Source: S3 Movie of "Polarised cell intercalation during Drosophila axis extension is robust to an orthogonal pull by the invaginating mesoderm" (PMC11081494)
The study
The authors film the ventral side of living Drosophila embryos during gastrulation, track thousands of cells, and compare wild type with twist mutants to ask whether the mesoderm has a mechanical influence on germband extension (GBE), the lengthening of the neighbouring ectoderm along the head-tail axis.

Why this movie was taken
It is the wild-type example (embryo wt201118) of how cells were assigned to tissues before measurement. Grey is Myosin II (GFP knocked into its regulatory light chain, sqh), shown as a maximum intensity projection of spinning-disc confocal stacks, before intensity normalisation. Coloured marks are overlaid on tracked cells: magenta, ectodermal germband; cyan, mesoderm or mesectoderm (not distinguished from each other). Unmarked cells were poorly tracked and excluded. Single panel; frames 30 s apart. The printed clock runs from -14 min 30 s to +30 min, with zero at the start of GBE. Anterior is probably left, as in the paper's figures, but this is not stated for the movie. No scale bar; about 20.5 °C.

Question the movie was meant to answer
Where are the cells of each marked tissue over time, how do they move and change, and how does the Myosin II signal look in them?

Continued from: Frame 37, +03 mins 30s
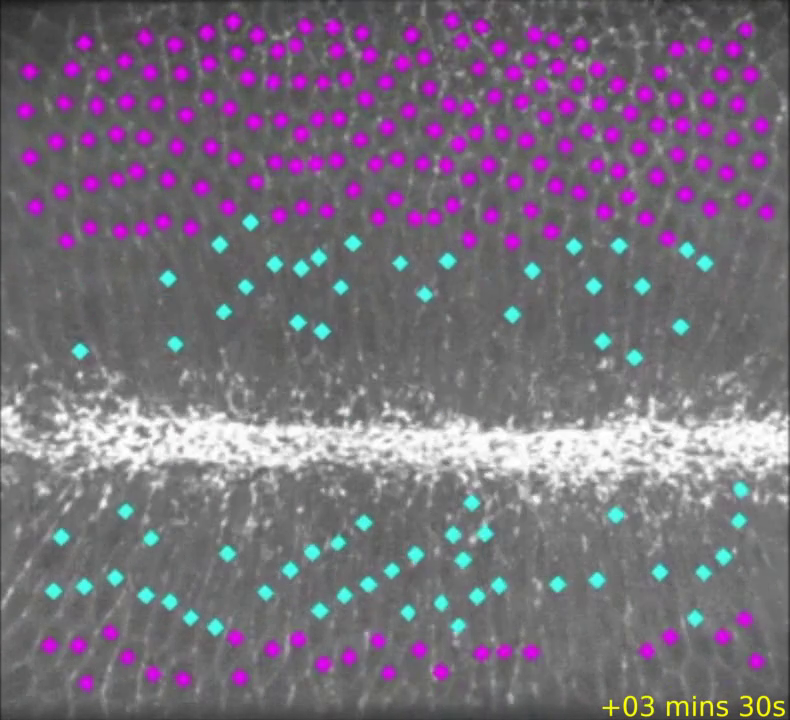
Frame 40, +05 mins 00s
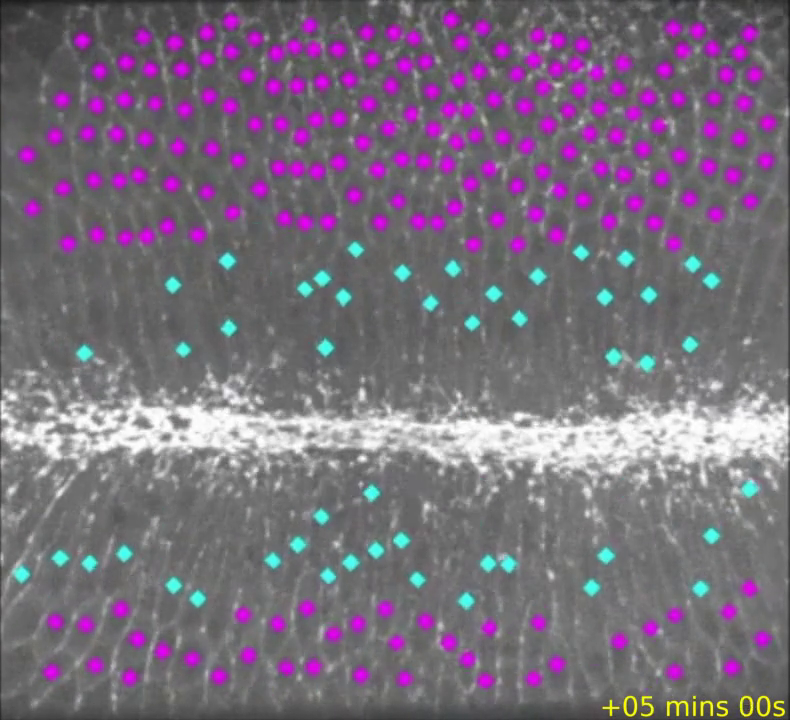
The mesoderm is still gathering in both flanks, and the near germband edge has begun to follow. Having moved slightly away before, edge cells shift about a fifth of a cell spacing toward the midline while outer rows stay nearly put, so the germband keeps widening and is now about a quarter wider than at first. Near-side mesoderm moves farther, up to about half a spacing, and keeps stretching. Far-side mesoderm and germband advance together by about one spacing, while the Myosin II band shifts less than half as far the same way, so convergence exceeds any roll.

The band narrows most midway along, where its mesh lines up with the head-tail axis, consistent with axial tension and with its walls folding together. Tracks continue to drop out beside it as cells stretch and bend inward. The groove, clear in the membrane movie of the same embryo, still does not show in the projected Myosin.

Germband rows lengthen slightly as their ends separate, by nearly 1% in the outer rows and half that at the edge, where cells mostly drift together toward the probable posterior. Germband Myosin forms longer streaks across the axis, now at both ends, supporting junctional enrichment; stretching may also align these junctions.

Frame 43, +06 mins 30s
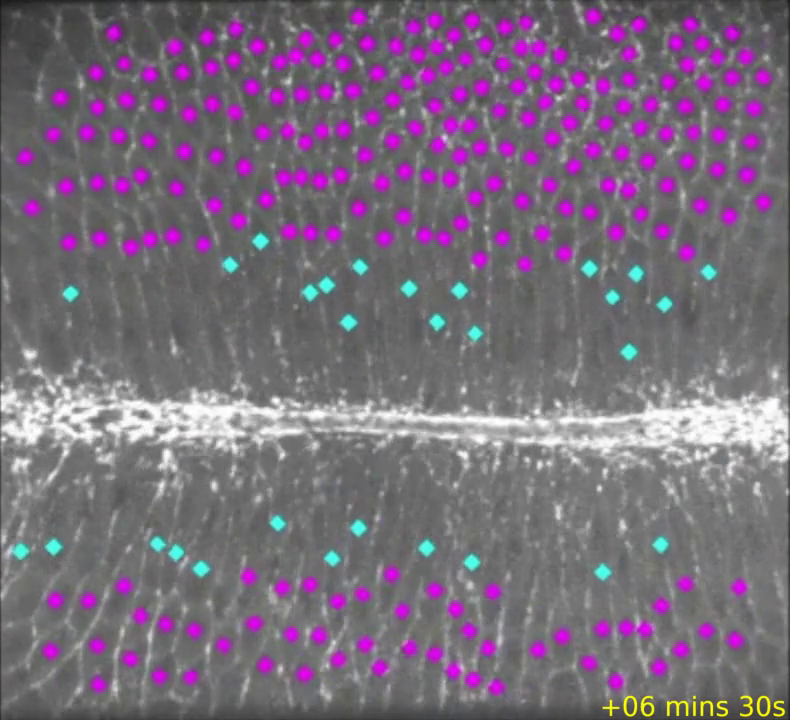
The mesoderm's furrow is now probably closing, and midway along the axis its structure finally shows in the Myosin II. There the mesh narrows sharply and, by +6 min, resolves into two parallel bright lines flanking a dimmer strip. The lines are probably apical Myosin along the furrow's opposing lips, with the strip between them sinking. This is not the start of folding: the membrane movie of the same embryo shows a groove along most of the strip several minutes earlier. Both ends remain a broader mesh, so closure is uneven along the axis.

The near germband is now being drawn in. Midway along, its edge moves about 0.6 of a cell spacing toward the midline, and its outer rows, previously still, follow nearly as far, so the germband stops widening. Nearby mesoderm moves only a little faster, so less of the pull is lost to stretching. The far flank advances about 1.3 spacings while the band still shifts nearly half a spacing the same way, so roll continues but convergence dominates.

Germband lengthening now clearly includes edge rows: their probable posterior end moves outward by about half a spacing while the other end stays put. Myosin streaks lengthen across the axis, through junctional enrichment, stretching or both.

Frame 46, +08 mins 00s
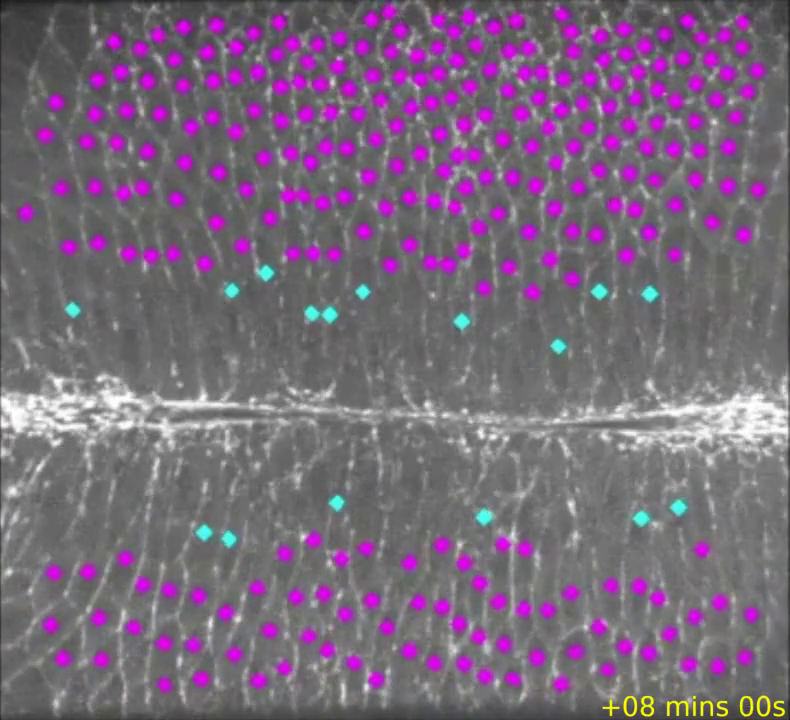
The mesoderm's furrow is probably deepening, and its lips are closing outward from midway along the axis. The paired Myosin II lines that first appeared midway now close to a thin, weaker double line there, while the two-line form reaches farther toward both ends, which remain broad mesh. The central dimming probably means that apical Myosin is sinking with the invaginating cells or leaving the projected layers, though Myosin loss is also possible.

The germband is now carried in on both sides. Midway, near-side edge cells move about one cell spacing, matching the adjacent mesoderm, and inner, middle and outer rows follow nearly as far, so the germband no longer widens; the probable anterior end lags. The far-side germband advances up to 1.8 spacings and its mesoderm about two. With the band nearly still, this is true convergence.

Germband lengthening continues through this pull, now on both flanks and at about twice the previous pace: probable posterior cells move outward by about half a spacing, while anterior ones barely shift. Myosin streaks across the axis grow clearer, consistent with junctional enrichment plus stretching.

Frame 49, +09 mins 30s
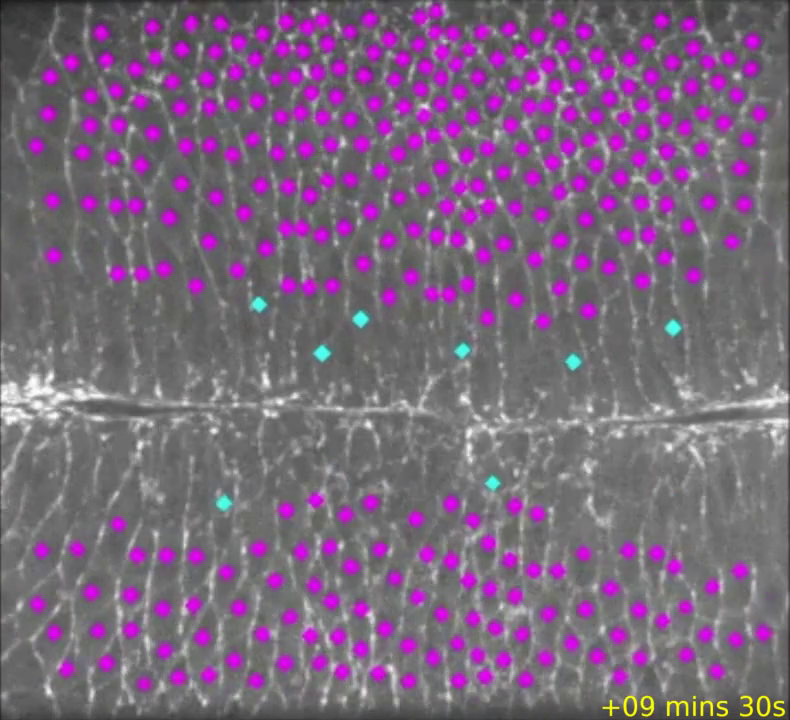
The mesoderm's furrow is probably closing midway along and extending this closure toward both ends. The central Myosin II lines merge into one thin, faint line, broken in places. The broad mesh shrinks at the probable anterior end and is almost entirely resolved into paired lines at the posterior. Progressive internalisation would explain this, though Myosin loss remains possible. Most remaining mesoderm/mesectoderm tracks disappear.

The germband now fills in from both sides with little roll. Near-side edge and outer rows advance together by about 1.3 cell spacings midway, less at the ends, and new outer cells enter view. Far-side germband rows move up to two spacings, so these flanks are no longer simply being stretched toward the furrow.

Lengthening becomes clearly bidirectional and faster, about 3% in 90 s on the near flank and 4% on the far one. Cells at the probable posterior move outward by half to two thirds of a spacing and anterior ones by about one third, and rows beside the mesoderm now lengthen more than outer rows. Germband Myosin streaks join into longer lines across the axis, consistent with junctional enrichment, stretching or both.

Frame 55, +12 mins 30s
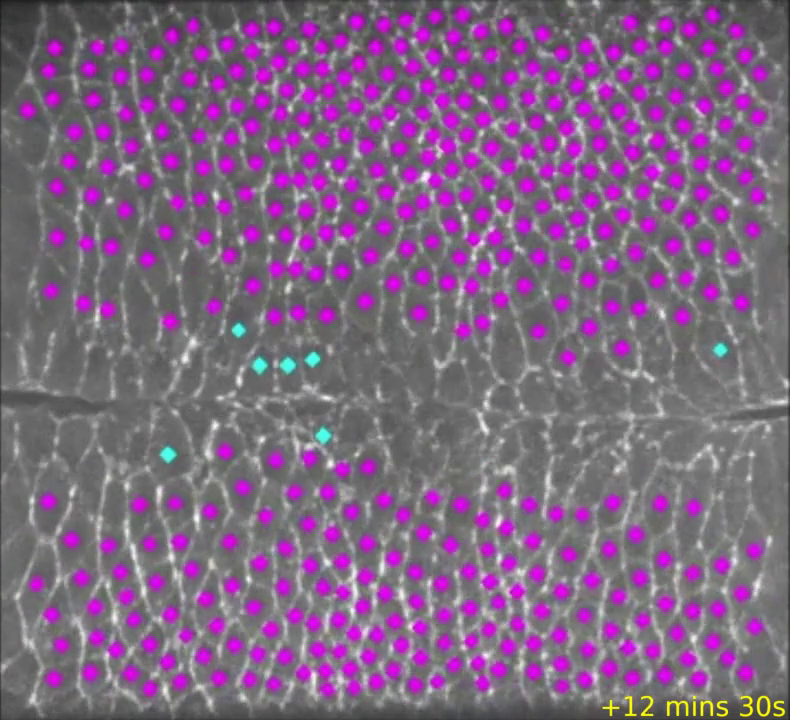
The mesoderm is probably now internalised along most of the axis, and the germband, released from the inward pull, lengthens faster than before. The bright Myosin II mesh at the probable anterior end shrinks away by about +11.5 min. Dark clefts remain at both ends, while midway the furrow line gives way to a low-Myosin seam bordered by polygonal cell outlines. Those still marked beside it are probably mesectoderm. The membrane movie of the same embryo still shows a shallow trough along the whole seam, so sealing is incomplete.

The near germband edge travels about 1.5 cell spacings, mostly in the first two minutes, then slows sharply; the far side advances up to three and also slows late. Outer rows move farther than edge rows, so the germband narrows by about 10% across the embryo. Cell outlines become shorter in that direction, so the stretch built up earlier is relaxing.

Extension accelerates as this happens: both flanks lengthen by about 9% in three minutes, most strongly beside the mesectoderm, with cells toward both ends moving outward by about 1 to 1.7 spacings. Elastic recovery of stretched cells and active intercalation could both contribute. Myosin lines across the axis persist, strongly in the far flank, even as the pull weakens, favouring genuine junctional enrichment over stretch-alignment alone. Elsewhere, Myosin outlines more compact polygons.

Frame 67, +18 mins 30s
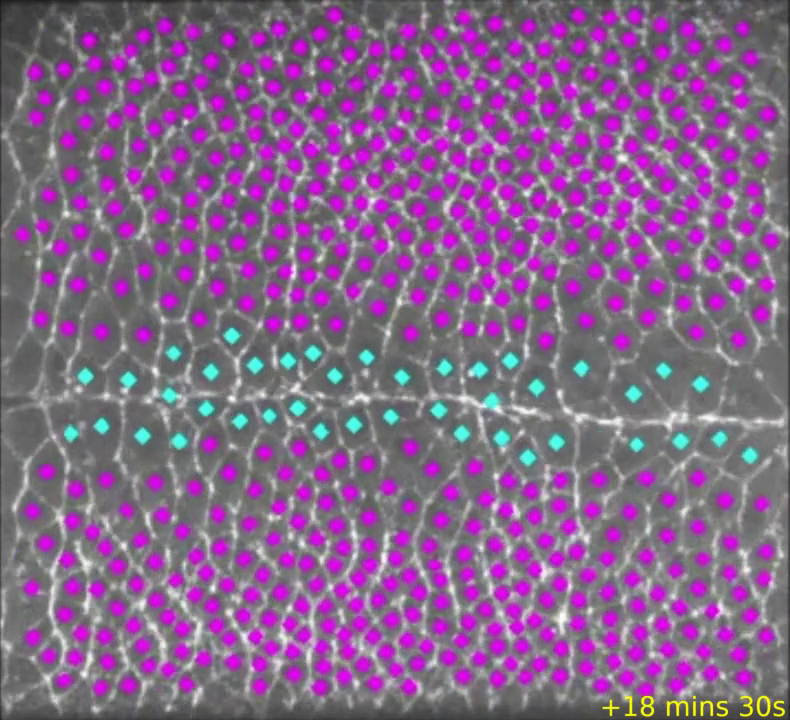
The mesoderm has probably finished internalising, and the mesectoderm now seals the ventral midline. The clefts shrink from both ends and are nearly gone by about +15.5 min, although the membrane movie of the same embryo keeps a depression at the probable anterior end to at least +16.5 min. Cells flanking the seam become trackable again as polygonal cells with broad apices. With mesoderm gone from the surface, the remaining marks here are almost certainly mesectoderm. Myosin II assembles along their shared midline, first toward the posterior and in the anterior half, then across the central gap, forming a nearly continuous, straight line. It is probably a tensile junctional cable, although Myosin in the closing furrow just below could contribute.

The inward pull is largely over: both germband edges stop approaching by about +14 to +15.5 min. Germband rows still close up behind the edges as cells shorten across the embryo, and by about +15.5 min the near flank has lost all the width it gained earlier, consistent with relaxation and then convergence.

Extension continues nonetheless, by about 17% in these six minutes, somewhat more slowly toward the end. Posterior mesectoderm moves outward by about two thirds of a cell spacing in the last three minutes, while anterior movement slows. Long Myosin lines across the axis persist within an increasingly polygonal germband mesh, consistent with ongoing intercalation, although individual neighbour exchanges cannot be resolved.

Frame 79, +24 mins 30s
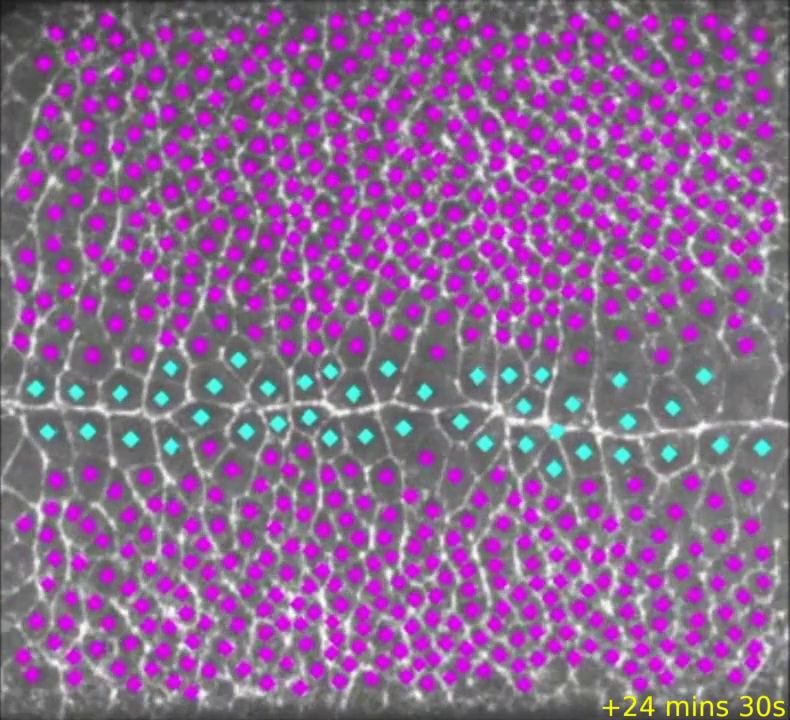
The ectoderm is now extending without visible mesoderm contraction, and the mesectoderm lengthens with it. Mesectoderm at the probable posterior moves outward by about one cell spacing in six minutes, more slowly than before, while the anterior moves about a quarter as far. The strip lengthens by roughly 10%. Its marked cells largely keep their order as gaps between them widen unevenly, so it is probably stretching more than rearranging. The near germband edge moves a further third of a spacing toward the midline anteriorly but hardly at all posteriorly, consistent with the mesectoderm narrowing as it lengthens.

Midline Myosin II becomes smoother and more continuous, joining mesectoderm outlines at cell corners. This favours a shared junctional cable over signal from a closing furrow below. Slight bends now appear where transverse junctions meet it, perhaps pulling on it.

Germband cells pack more closely, particularly in the near anterior flank, and Myosin lines across the axis persist. Continued intercalation fits, but exchanges remain unresolved.

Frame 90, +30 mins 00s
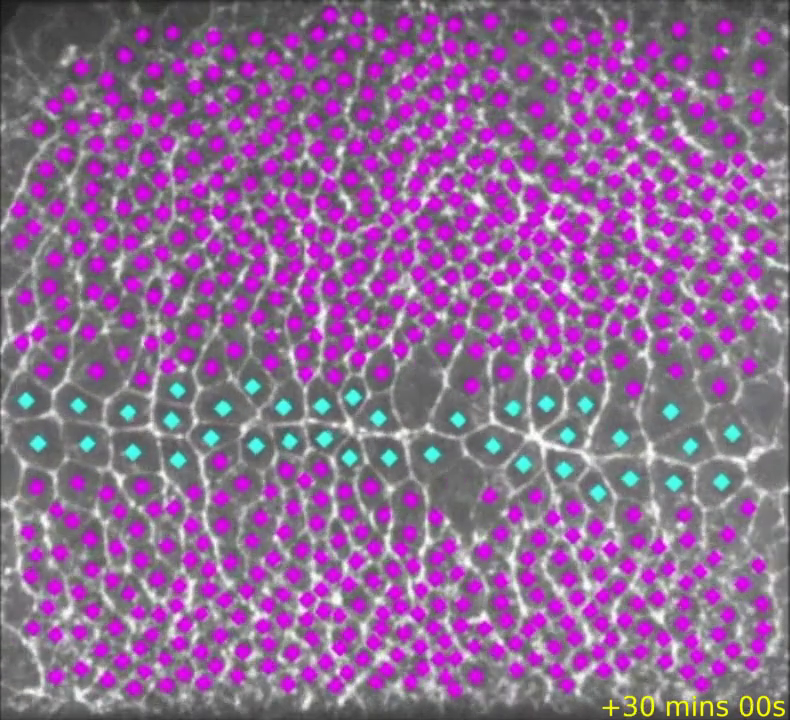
The mesectoderm keeps lengthening with the germband long after mesoderm contraction has left the surface. Its marked strip elongates by about another 10%: probable posterior cells travel about one and a half mesectoderm cell spacings, somewhat faster than before, and anterior cells barely move. Their order again largely holds while gaps open unevenly, consistent mainly with stretching. The whole midline also shifts toward the far flank, more at the posterior, and both germband edges beside it travel along, so this is probably embryo roll or turning, not renewed inward pull.

The midline Myosin II cable is weakening anteriorly and kinking. It loses roughly 30% of its signal over the anterior half while the posterior half and the germband junctions keep theirs, so bleaching does not explain it. The line zigzags more between cells, especially posteriorly, so tension along it may be falling or lateral junctions may be pulling it out of line. One posterior vertex stays bright where several junctions meet. A marked point on the midline nearby disappears at about +28 min; it lay on the junction with no visible cell outline of its own, so it was probably a tracking error.

A few large, pale cells near the midline lose their marks. Some may be rounding for mitosis, since mesectoderm cells are known to make one oriented division after sealing (PMC12951602), but no division is visible. Germband Myosin lines across the axis persist, although individual exchanges remain unresolved.

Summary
The ventral mesoderm folds inward through apical Myosin II contraction, first stretching the neighbouring ectoderm toward the midline; the ectoderm then lengthens as that stretch relaxes. From -13.5 min, short-lived Myosin foci gathered in a mesodermal band, and by -6 min they formed a nearly continuous mesh. Cells converged and packed within it, while mesoderm on both flanks was drawn out. The near germband widened steadily too, by about a quarter by +5 min. The ends of the mesoderm, and later edge germband, also shifted inward along the head-tail axis.

The membrane movie of the same embryo shows a groove along most of the strip from about -0.5 min. Paired Myosin lines midway along by +6 min probably mark its closing lips. Both germband flanks were then carried in, until the edges stopped at about +14 to +15.5 min. Outer germband began to lengthen around +2 min, but extension was fastest from about +9.5 to +15.5 min, as cells shortened across the embryo, and continued more slowly to +30 min. Myosin lines across the axis persisted throughout. Known junctional contraction and posterior midgut pull (PMC4636290) probably drive much of this. Mesectoderm met at the midline and lengthened mainly by stretching.

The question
The movie largely answers this. Marked mesoderm/mesectoderm begins as a broad sheet (-14.5 min), converges under a dense Myosin mesh (-6, +2 min), loses most tracks as it folds (+8 min) and ends as narrow mesectoderm rows along the midline (+30 min). Germband starts on one visible side with diffuse Myosin, widens, moves inward from both sides (+8 min), then lengthens and carries Myosin lines across the axis (+8 to +30 min).

Mesoderm and mesectoderm share one mark, tracks fail where deformation is greatest, the projection hides depth, a slow roll adds to far-side motion, and neighbour exchanges are unresolved. In the companion twist movie, measured the same way, germband widened by no more than about 6% and no groove formed. This supports mesoderm pull as the cause of the widening, but it is one embryo of each kind.

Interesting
1. Mesectoderm builds a shared midline Myosin cable by +18.5 min, which is continuous at +24.5 min, then dims by about 30% anteriorly and kinks by +30 min. It could seal or align the midline before tension falls. The change is clear; its function is a guess. Laser cuts at both stages would compare tension, and local Rho inhibition would test need.

2. Mesoderm pull may delay extension. Outer rows lengthen from about +2 min while edge rows beside the mesoderm still shorten, and edge rows follow by +5 min, then lengthen fastest from +9.5 min. By +8 min the twist germband is already about 8% longer than at the first frame, while the wild-type near flank has only recovered its starting length. Yet twist also shortens slightly before zero, so not all early axial shortening comes from the mesoderm. Confidence is modest. Row-by-row strain in several embryos of each genotype, corrected for curvature, would test this.

3. The furrow probably closes first midway along the axis: paired Myosin lines appear there while the ends remain broad mesh (+6 to +8 min), although the groove itself is much older and longer. Central cells may contract earlier, or the ends may resist bending. The closing sequence is clear, but depth is not. Light-sheet cross-sections, with optogenetic activation of contractility moved along the axis, would separate these.

